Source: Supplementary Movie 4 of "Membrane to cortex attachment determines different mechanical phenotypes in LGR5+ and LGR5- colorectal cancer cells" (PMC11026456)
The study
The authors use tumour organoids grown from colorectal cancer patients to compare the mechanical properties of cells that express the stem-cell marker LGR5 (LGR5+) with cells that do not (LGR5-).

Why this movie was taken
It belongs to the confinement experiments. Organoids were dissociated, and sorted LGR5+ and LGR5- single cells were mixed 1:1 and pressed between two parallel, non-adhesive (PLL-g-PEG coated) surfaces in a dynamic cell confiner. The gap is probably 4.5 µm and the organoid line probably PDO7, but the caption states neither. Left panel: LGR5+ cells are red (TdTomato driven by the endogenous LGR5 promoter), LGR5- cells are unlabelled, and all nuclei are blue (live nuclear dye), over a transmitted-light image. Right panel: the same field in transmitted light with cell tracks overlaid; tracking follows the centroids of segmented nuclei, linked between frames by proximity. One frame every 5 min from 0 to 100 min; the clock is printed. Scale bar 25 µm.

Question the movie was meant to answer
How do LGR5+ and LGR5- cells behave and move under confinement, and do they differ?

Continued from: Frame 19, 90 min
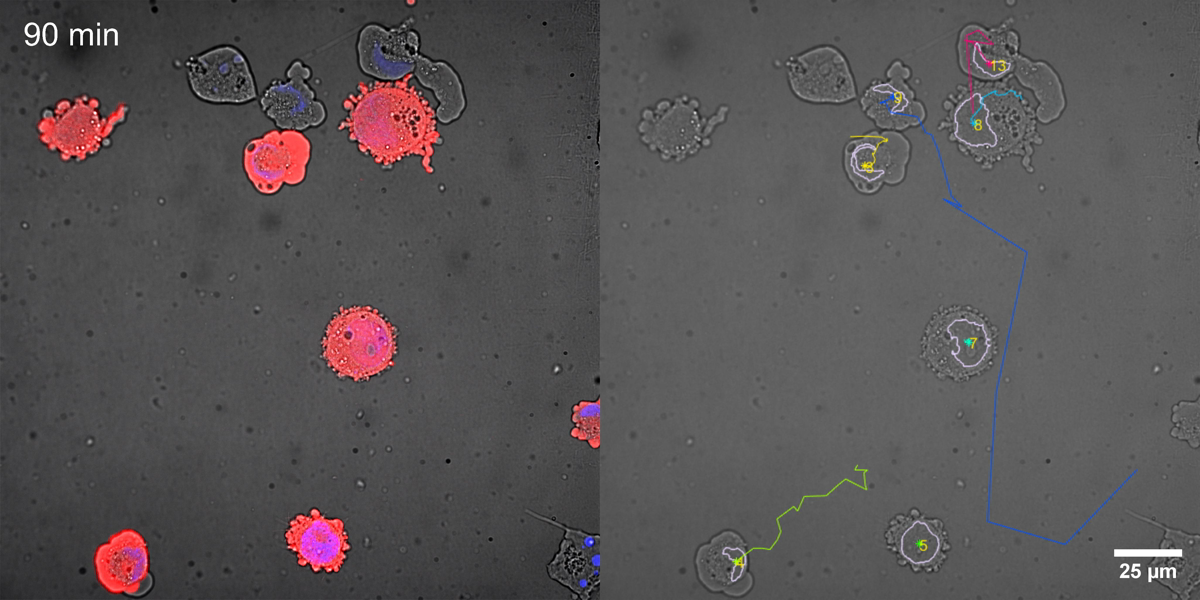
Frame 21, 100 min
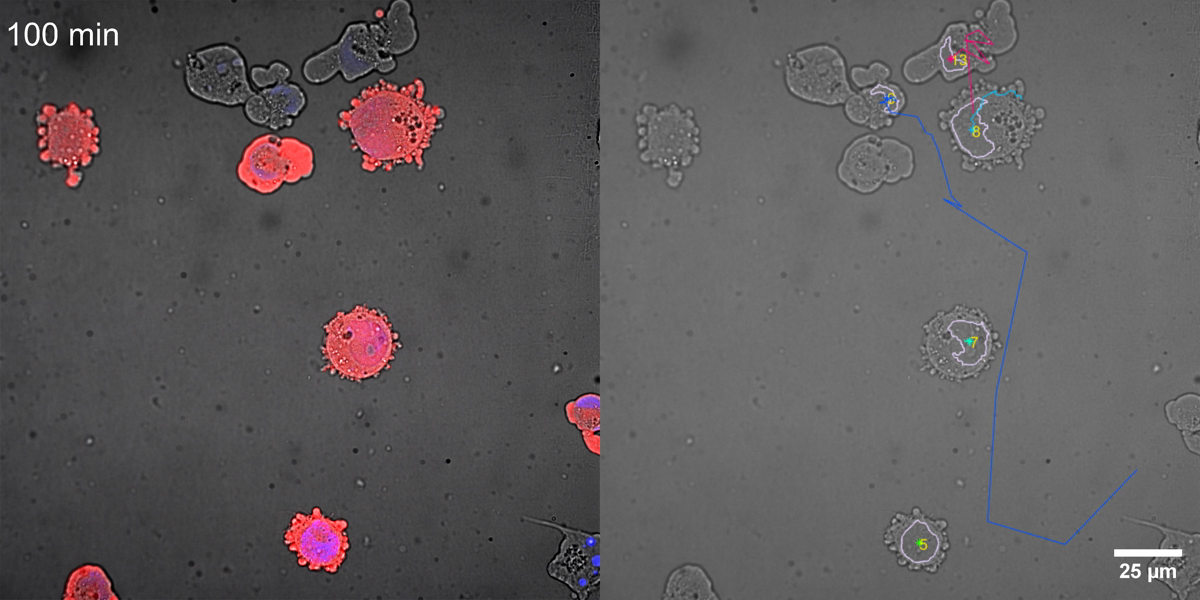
The top-edge LGR5- cell (label 13) abandons its long front and reverses: by 95 min it has withdrawn the lobe around track 8, and by 100 min a smooth lobe leads the opposite way while its nucleus shifts about 11 µm that way. The lobe was therefore probably undone by cortical reassembly and competing blebs, so the nucleus need not have been the only limit. The strand to track 9 is faint at 95 min and no longer seen at 100 min. Track 9 extends another lobe to track 2's former cell, then shortens it and stays stalled.

The LGR5+ cell at the side throws out and retracts a bent lobe of roughly 30 µm within 10 min, without net travel. Track 4 moves another 12 µm or so, still slowly and persistently, as it leaves view. The untracked LGR5+ cell shifts about 6 µm; tracks 3, 5, 7 and 8 bleb in place.

Both types bleb and make long lobes. Only an LGR5- cell migrated fast here. Two of the four LGR5- cells probably died, leaving two to compare with seven LGR5+ cells, too few to establish a population difference.

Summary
Colorectal cancer cells flattened between non-adhesive walls bleb from the first frame, probably because a contractile cortex pressurises the cytoplasm. Competing blebs mostly cancel. Travel seems to need one dominant, lasting front, with friction against the walls probably providing the push.

The LGR5- cell on track 9 is polarised from the start, steers by turning its whole front-rear axis, and covers about 170 µm of path by 20 min, at up to about 10 µm/min. By 35 min it stalls, its nucleus behind a narrow neck. A long lobe then leads slowly (40-60 min), the nucleus catches up by 75 min, and the cell ends stalled. The top-edge LGR5- cell repeatedly builds and reverses large fronts. The other two LGR5- cells probably die: track 2 by 20 min, one partly out of view from 55 min.

LGR5+ tracks 7 and 8 bleb in place throughout and track 5 from about 25 min; track 3 swaps broad blebs with little net travel. Track 4 migrates about 70 µm by 100 min. The LGR5+ cell first labelled track 1 moves about 43 µm between 40 and 100 min, untracked for most of it.

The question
Partly answered. Both types bleb, make long lobes (LGR5- at 40 min, LGR5+ at 60-75 min) and can move. The clearest contrast is at 20 min: LGR5- track 9 has migrated fast, while LGR5+ cells have barely shifted. The two LGR5- cells that stay intact make few, large, smooth lobes; LGR5+ tracks 1, 5, 7 and 8 keep mainly small blebs or slender processes, although tracks 3, 4 and the cell at the side form broad or long lobes. This suggests LGR5- cells polarise more readily, but two intact LGR5- cells against seven LGR5+ cells, one fast migrator and missed nuclei cannot establish a population difference. In the paper's second tracked field (Supplementary Movie 5), several LGR5+ cells hold long lobes and one with dim TdTomato travels about four nuclear diameters in 35 min, so neither lobes nor travel belong to LGR5- cells alone. Without an unconfined control, the movie cannot show that confinement caused the behaviour.

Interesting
First, lobes outrun nuclei through narrow necks in track 9 (35-60 min), the top-edge cell (90 min) and an LGR5+ cell (60-65 min). The nucleus may limit speed, but the top-edge lobe's withdrawal means bleb competition could explain it too. Moderate confidence. Test: alter lamin A/C levels and image nuclei, cortex and myosin II together.

Second, a thin strand from the top-edge LGR5- cell ends on track 2's dying cell (40-55 min), then on track 9 (70-90 min), and is gone by 100 min. It is probably a membrane tether left by adhesion and passed on when track 9 touched the dying cell. Preference for LGR5- partners is not supported: track 2 also touches LGR5+ track 1 (0-15 and 35-40 min), and track 9 rests against LGR5+ track 3 for part of 45-75 min. Low confidence. Test: label membrane and E-cadherin, block E-cadherin, and compare contact durations by cell-type pair.

Third, two LGR5- cells show nuclear fragmentation. In the partly hidden cell, blebs appear at 55 min, dye clumps at 60 min and brightens several-fold into round bodies by 80 min: apoptosis is fairly likely. Track 2 goes from strands (10-15 min) to small spots (20 min) without comparable brightening: moderately likely, since blebs can also trap micronuclei in living cells [PMC3206950]. If so, some early LGR5- blebbing reports death rather than a migration response. Confinement or dye and light damage could be responsible. Test: caspase-3 and envelope-rupture reporters, with unconfined, equally illuminated controls.

